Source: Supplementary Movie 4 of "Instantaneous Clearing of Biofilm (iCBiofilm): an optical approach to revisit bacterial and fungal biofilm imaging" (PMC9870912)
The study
The authors make microbial biofilms transparent by soaking them in a medium that matches their refractive index, so that thick biofilms can be imaged by confocal microscopy, in some cases while alive.

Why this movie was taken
It is the dye-free counterpart of a movie made with the RNA-binding dye thioflavin T. Live Staphylococcus epidermidis SE21, a clinical isolate, was left for 4 h at 37 °C in a glass-bottomed dish; unattached cells were then washed away and fresh medium with glucose added, presumably with 30% iodixanol as the clearing agent. There is no fluorescent marker: the grey signal is 633 nm laser light reflected by the sample (confocal reflection). One panel shows a 3D rendering in a box, seen obliquely from the side. Methods give one z-stack every 30 min, planes 1.216 µm apart. The clock at lower right runs from 0 to about 17 h; scale bar at lower left, apparently 10 µm (print is small).

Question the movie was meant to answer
Without any dye, how does the material on the glass change over time, and where do changes occur?

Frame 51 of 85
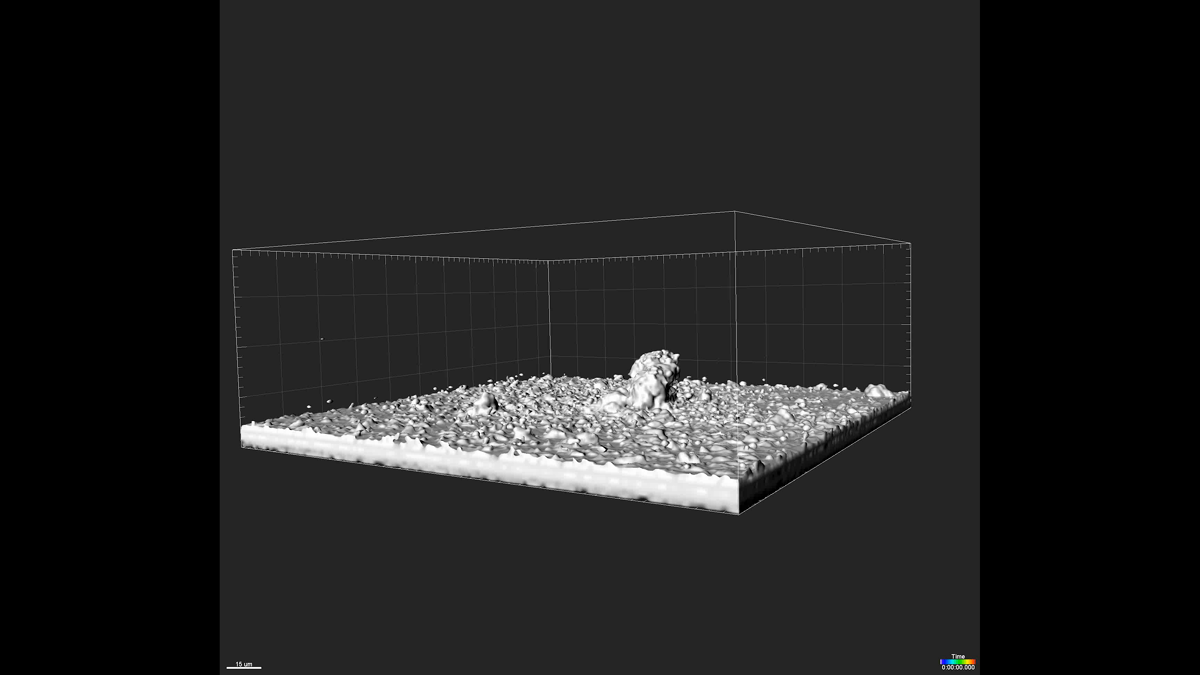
Staphylococcus epidermidis is a non-motile coccus about 1 µm across, so it builds a biofilm by sticking, dividing in place and holding its daughters together. In other work, surface proteins and the autolysin AtlE help cells attach. Polysaccharide intercellular adhesin, the protein Aap and extracellular DNA then build the matrix that binds cells to one another (PMC5835508), while phenol-soluble modulins loosen parts of the community (PMC4244807); which of these SE21 uses is not shown here. Fresh medium with glucose should now fuel division and matrix production, and the experiment asks where the attached material thickens, rises or detaches without a dye that might disturb it. Reflection marks refractive-index steps, so it cannot separate cells from matrix or live from dead.

At clock zero, after 4 h of attachment and a wash, the population is already patchy. Low bumps only a micrometre or two high cover the glass, probably single cells and small clusters, with a few larger mounds. One aggregate stands roughly 25 µm tall, its lobed head overhanging a narrower base, so its cells must already cohere strongly. It may have settled as a preformed clump, since 4 h seems short for growth from one cell. The continuous slab beneath probably includes reflection from the glass, so its thickness should not be read as biofilm depth.

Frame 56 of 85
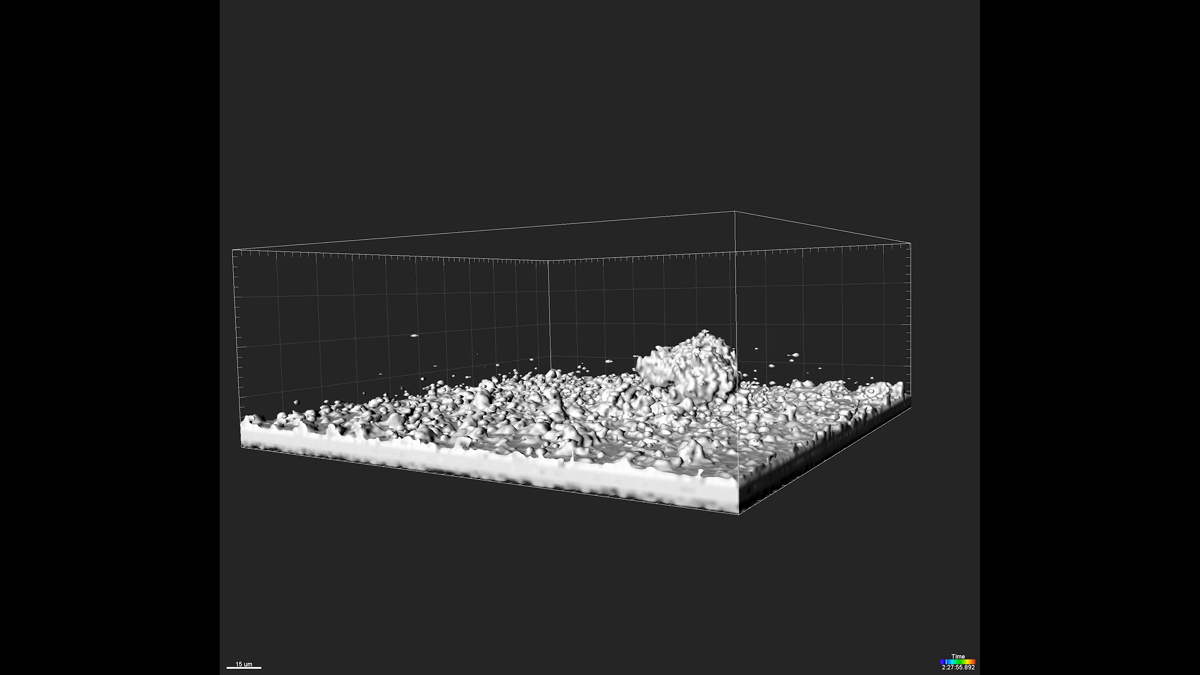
The attached cells are now growing as a community: by about 2.5 h the low bumps across the glass have become taller, rounder and more crowded, as expected if clusters divide in place and hold their daughters in matrix. The carpet coarsens gradually and unevenly, leaving smooth, sparsely covered ground between clusters.

The tall aggregate does not simply grow where it stands. Over the first 2 h the foot of its main body comes to lie about 20 µm further along the glass, while other mounds nearby keep their places, so the aggregate itself moved and not the field of view. At about 1.5 h a flat break runs across it, as if it shifted while the planes were being scanned. By 2 h the narrow, top-heavy form has become a broad mass with an overhanging lobe on the trailing side, about twice as wide and some 9 µm taller. Division alone should not reshape and displace it so fast. It probably slid, rolled or toppled on a weak hold to the glass, perhaps merging with the small mound at its base; a clump joining its leading flank is the main alternative. It stays coherent throughout, so its cell-to-cell bonds probably outlast its grip on the glass.

More isolated specks now hang above the surface, shifting between time points. They are probably drifting cells or small clumps, but whether they are shed or arriving is unclear.

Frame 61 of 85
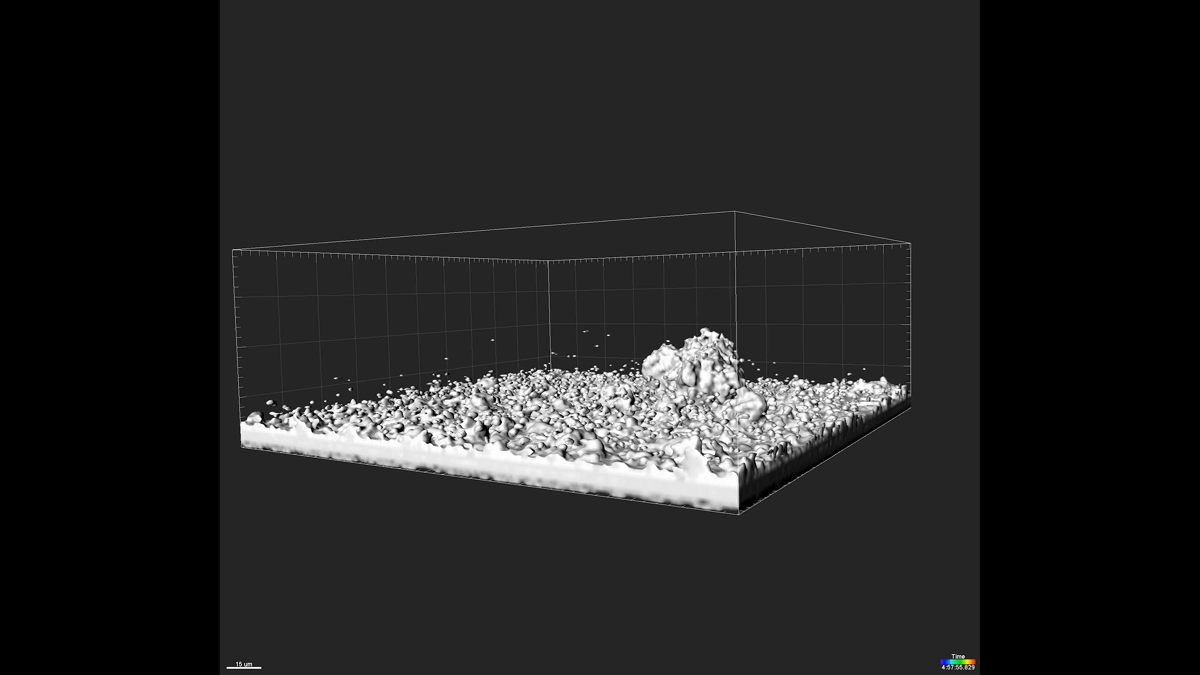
The attached cells are now spreading sideways more than upward. Between about 2.5 and 5 h the smooth ground fills with closely packed small clusters until the carpet is nearly continuous, yet its cut edge gains only about 1 µm. Daughters held beside their parents would do this, and drifting cells may also be settling into the gaps. Growth is patchy: near the closest corner a cluster comes to stand about 10 µm above the carpet at the cut edge by 5 h.

The tall aggregate holds its new position and barely rises, though its side lobe becomes rounder and is set off by a deeper cleft. Its cells may be dividing slowly, or losses may balance growth; reflection shows mainly its outer shape and cannot tell these apart.

A mound more than 10 µm across appears beside the aggregate's base between about 4 and 4.5 h, and remains. One or two divisions could not build it from the low carpet, so a cohesive clump probably settled there, either drifting in or breaking from the aggregate. The aggregate shows no obvious matching loss.

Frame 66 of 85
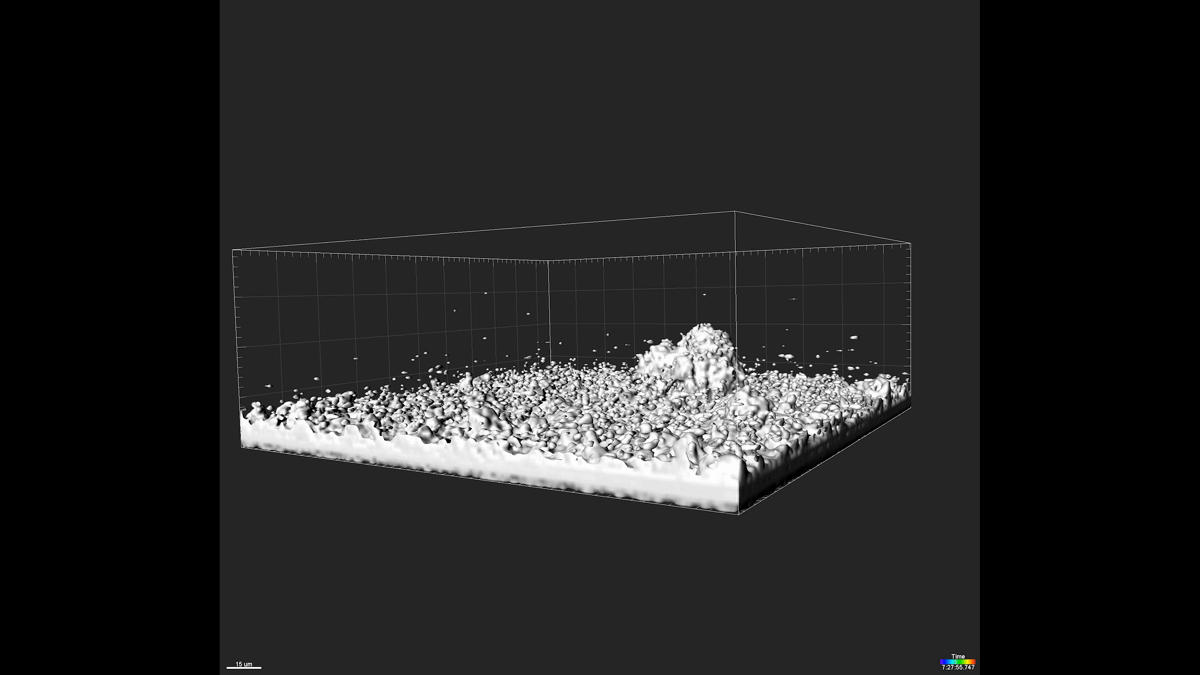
The carpet has changed from colonising bare glass to thickening as a closed layer. Between about 5 and 7.5 h the remaining smooth patches disappear under tightly packed small bumps, and the cut edge rises by about 2 µm. The rise is uneven: it is largest around the cluster near the closest corner and at the opposite end of that edge, and smaller between. With little free glass left, daughters held by matrix are probably being pushed upward, though settling cells could add to this.

The mound beside the aggregate stays in place but stands out less by 7.5 h. The carpet is probably growing up around it, and it may also be flattening or losing cells. The aggregate keeps nearly the same width while its side lobe flickers between more and less distinct, but its crest also climbs by about 2 µm. Tower and carpet therefore gain height together, and the tower stands as far above its surroundings as before. Cells at the crest are probably still adding material at about the carpet's pace, although pushing from below or capture of drifting cells would look the same.

Specks above the surface become steadily more numerous, many just over the carpet. That fits a larger population releasing cells or small clumps, but growth of unattached cells in the medium would look the same.

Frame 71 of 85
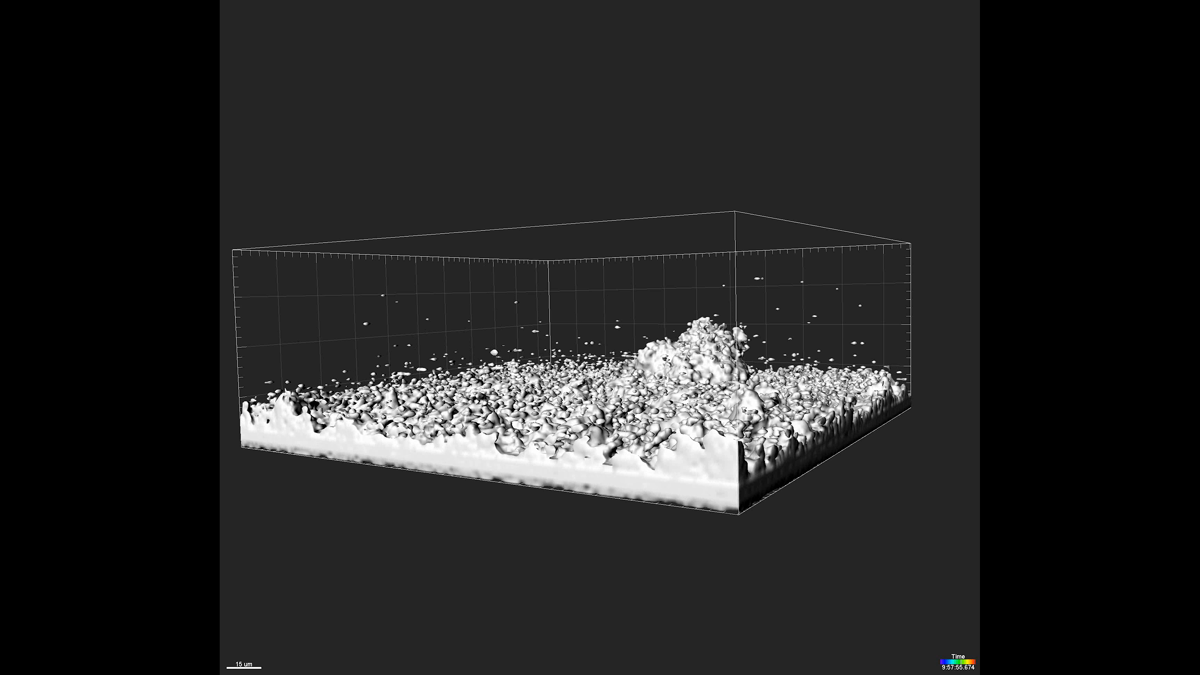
The closed carpet keeps thickening, and the tower is still keeping pace with it. Between about 7.5 and 10 h the carpet's cut edge rises by about 2.5 µm overall and by roughly 6 µm near the closest corner, where it stands in tall, jagged peaks. Cells stacked by division and held in matrix would do this. In rich medium *S. epidermidis* can double in about an hour or less, so this modest rise suggests slower growth, denser packing or steady loss.

The tower's crest climbs by a similar 2 to 3 µm, so burial has hardly begun, even though its lower flanks begin to merge with the carpet. The cleft beside its lobe shallows from about 8.5 h, giving a broader slope, and small knobs then persist on its crest and far flank. These may be budding microclusters or cells loosening before release; no large piece visibly breaks away. The neighbouring mound stands out again at 10 h, but it has varied between time points, so I would not call that growth yet.

Specks are now at their most numerous, several times as many as in the first hours, and often lie higher above the carpet. That is consistent with shedding or growth of unattached cells.

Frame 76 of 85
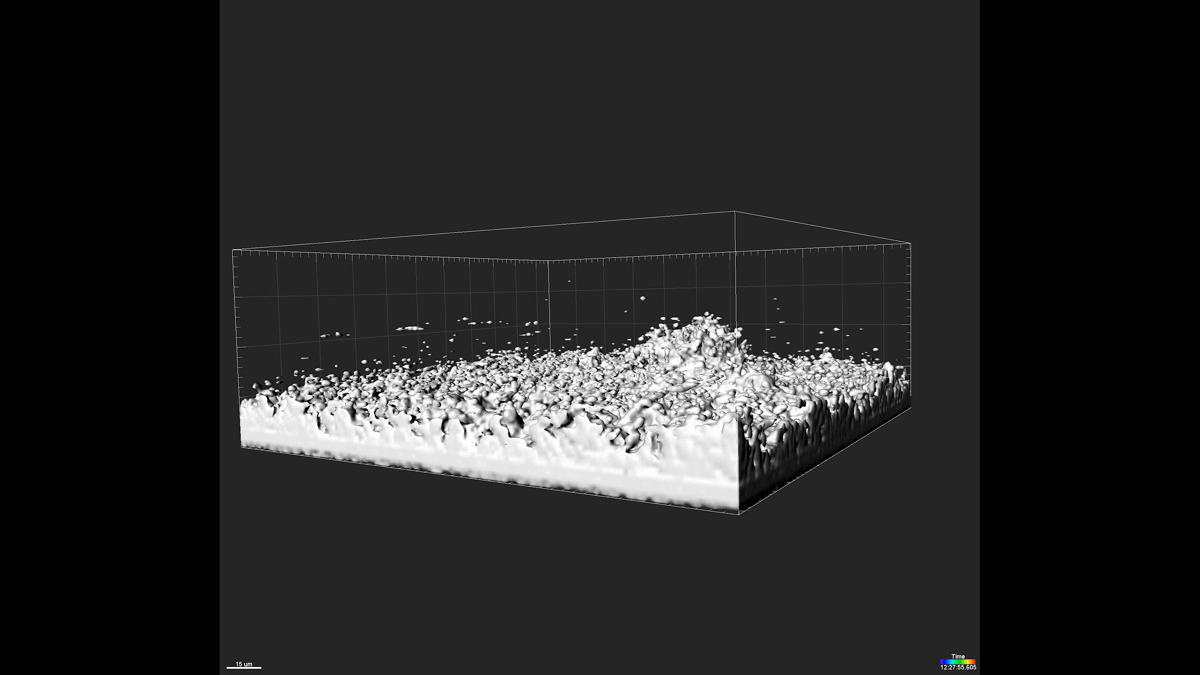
The carpet is gaining height faster and now outpaces the tower, so its cells are probably still dividing and being held in matrix while the low ground begins to catch up. Between about 10 and 12.5 h the cut edge rises by nearly 4 µm, most of it between about 10.5 and 12 h and along most of its length. Its tall spikes need not be real columns, since confocal imaging stretches objects vertically.

The tower's crest gains only about 1 µm while its cleft and steep flanks blend into the rising carpet, leaving a broad cone. Burial and infilling explain this better than fast tower growth, though some slumping is possible. The neighbouring mound is also being absorbed.

At about 11 h a long, rough sheet appears raised behind the carpet, beside the tower, and is gone half an hour later. It could be a loose raft passing or a flap lifting and resettling, but with no lasting gap visible, detachment is unproven. Movement during the scan could also produce it.

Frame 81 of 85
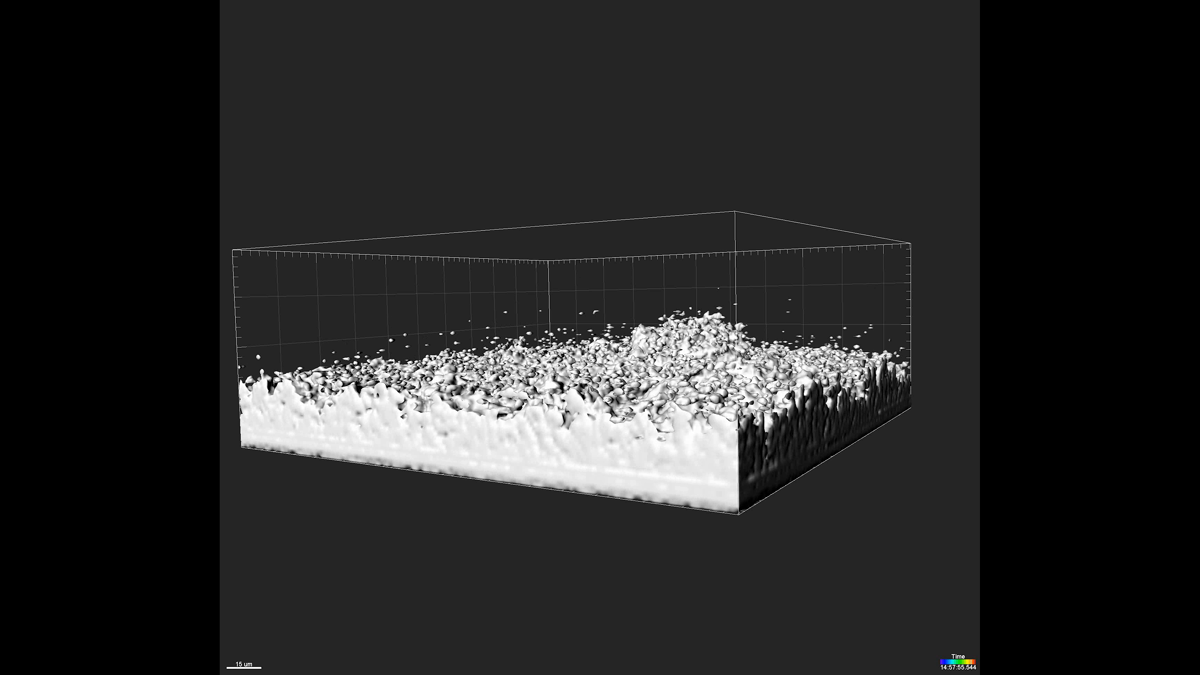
The carpet is now thickening at its fastest so far and filling in, so its cells are probably dividing into the spaces between clusters as well as pushing the layer upward. Between about 12.5 and 15 h the cut edge rises by about 6 µm along most of its length, roughly 2.5 µm an hour, against 1 µm an hour around 7.5 to 10 h. Only the stretch at the closest corner, already tall, gains little. Deep notches beside that corner narrow or close, their floors rising about 10 µm by 14.5 h, and a small cavity in the cut face at 14.5 h is nearly gone by 15 h. Daughters and matrix packing these gaps would explain this, but blurred reflection from a denser layer could also hide real pores or channels and exaggerate the gain.

The tower's crest rises only about 1 µm, while its lower slopes merge further into the carpet and take on the same fine, bumpy texture. One upper shoulder looks steeper at 15 h, too recent to call growth. Without visible loss of a large piece, slow growth at the crest or balanced shedding both remain possible.

Specks still hover mostly just above the carpet, so exchange with the medium probably continues, though its direction is unclear.

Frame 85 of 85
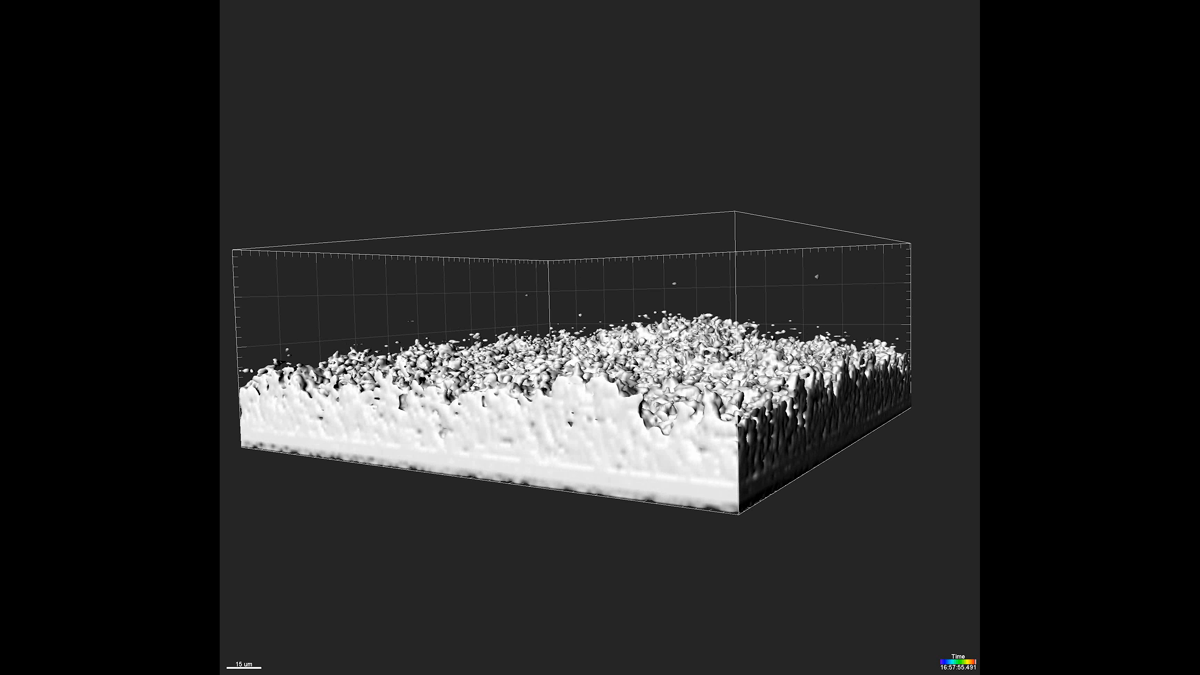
The biofilm is still building, by about 4 µm at the cut edge between 15 and 17 h, but unevenly: by 17 h a hollow roughly 20 µm across opens there near the closest corner, so the gap filling I described there did not last. The hollow stands out from 16.5 h and is steep-sided by 17 h. Its floor lies only 2 or 3 µm below the earlier surface while the carpet beside it rises several micrometres, so uneven growth probably explains most of it. Local shedding, perhaps after matrix loosening, could add to it, but no departing clump is visible.

The tower is now a low, broad swell: its crest stays roughly level while the carpet climbs its flanks, and the steeper shoulder seen at 15 h did not persist. Burial fits best, with some slumping or surface loss possible. Specks over the carpet fall by nearly half between 15 and 17 h. That may mean less shedding, more recapture or fewer free cells, although the rising carpet also leaves less open medium in view.

Over 17 h, then, carpet and crest both gained height, about 20 µm and 16 µm. The tower gained more than half of its share in the first 2.5 h, when it also moved and changed shape, whereas most of the carpet's came after 10 h and across the whole field. Reflection cannot say how much is cells or matrix.

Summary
*S. epidermidis* cells cannot swim, so they build a biofilm by sticking, dividing and holding daughters in a matrix, which turns scattered clusters into a layer. At clock zero, low bumps and one overhanging aggregate about 25 µm tall sit on patchy ground. In the first 2 h the aggregate's main body shifts about 20 µm along the glass and doubles in width, probably by sliding, rolling or toppling, perhaps with merging. A mound appears beside it by about 4.5 h, probably a settled clump.

The clusters crowd sideways until the carpet is nearly continuous at about 5 h and closed by 7.5 h. It then rises ever faster, from about 1 µm an hour at 7.5–10 h to about 2.5 µm an hour at 12.5–15 h, for a total gain of about 20 µm. The aggregate's crest gains about 9 µm during its early reshaping, then keeps pace with the carpet until about 10 h. After that it nearly levels off while the carpet buries its flanks. A hollow opens at the cut edge by 17 h. Drifting specks multiply until about 8–10 h and are roughly halved by 17 h, which suggests exchange with the medium in an unknown direction. Division is inferred, not resolved.

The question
The movie answers this partly. It shows where material changes: the carpet spreads between clusters first (frames 51 to 61), then thickens across the whole field (71, 76, 81 and 85). The aggregate moves and changes shape early, and is absorbed into the carpet only after about 10 h. Local reversals occur too, notably the late hollow in frame 85.

It does not show what the material is. Reflection cannot separate cells from matrix, living from dead, or growth from settling. The rendered surface also hides internal structure, and the slab at the glass makes absolute thickness unreliable. The thioflavin T movie shows a similar order of events, with scattered clumps on sparse ground, then a closing carpet that absorbs them. One field of each, with a different signal, cannot show whether the dye alters the rate.

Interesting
First, the tower comes before the carpet and is then buried. In the usual staphylococcal scheme, towers and channels form as the biofilm matures (PMC4244807). The crest nearly stops rising after about 10 h while the carpet speeds up. Growth there may slow, or shedding may balance it. I am fairly confident in the levelling, since specks are still detected higher up, but not in its cause. A growth reporter with single-cell tracking, and matched volume measurements, could separate these explanations.

Second, the aggregate's displacement and the mound's sudden arrival suggest that whole clumps move and reattach, so architecture may depend on more than division. I am fairly sure the aggregate moved, because nearby mounds did not, but not how. Imaging every minute with two differently labelled populations would distinguish moving or arriving clumps from local offspring.

Third, the hollow at 16.5–17 h could be an early channel, matrix loosening or simply slower growth. I am sure only that it appears, and it is at the cut edge. In other work, beta-type phenol-soluble modulins help open channels and detach clusters (PMC4244807). Longer imaging of a larger field, with and without these peptides, would test whether such hollows persist and depend on them.

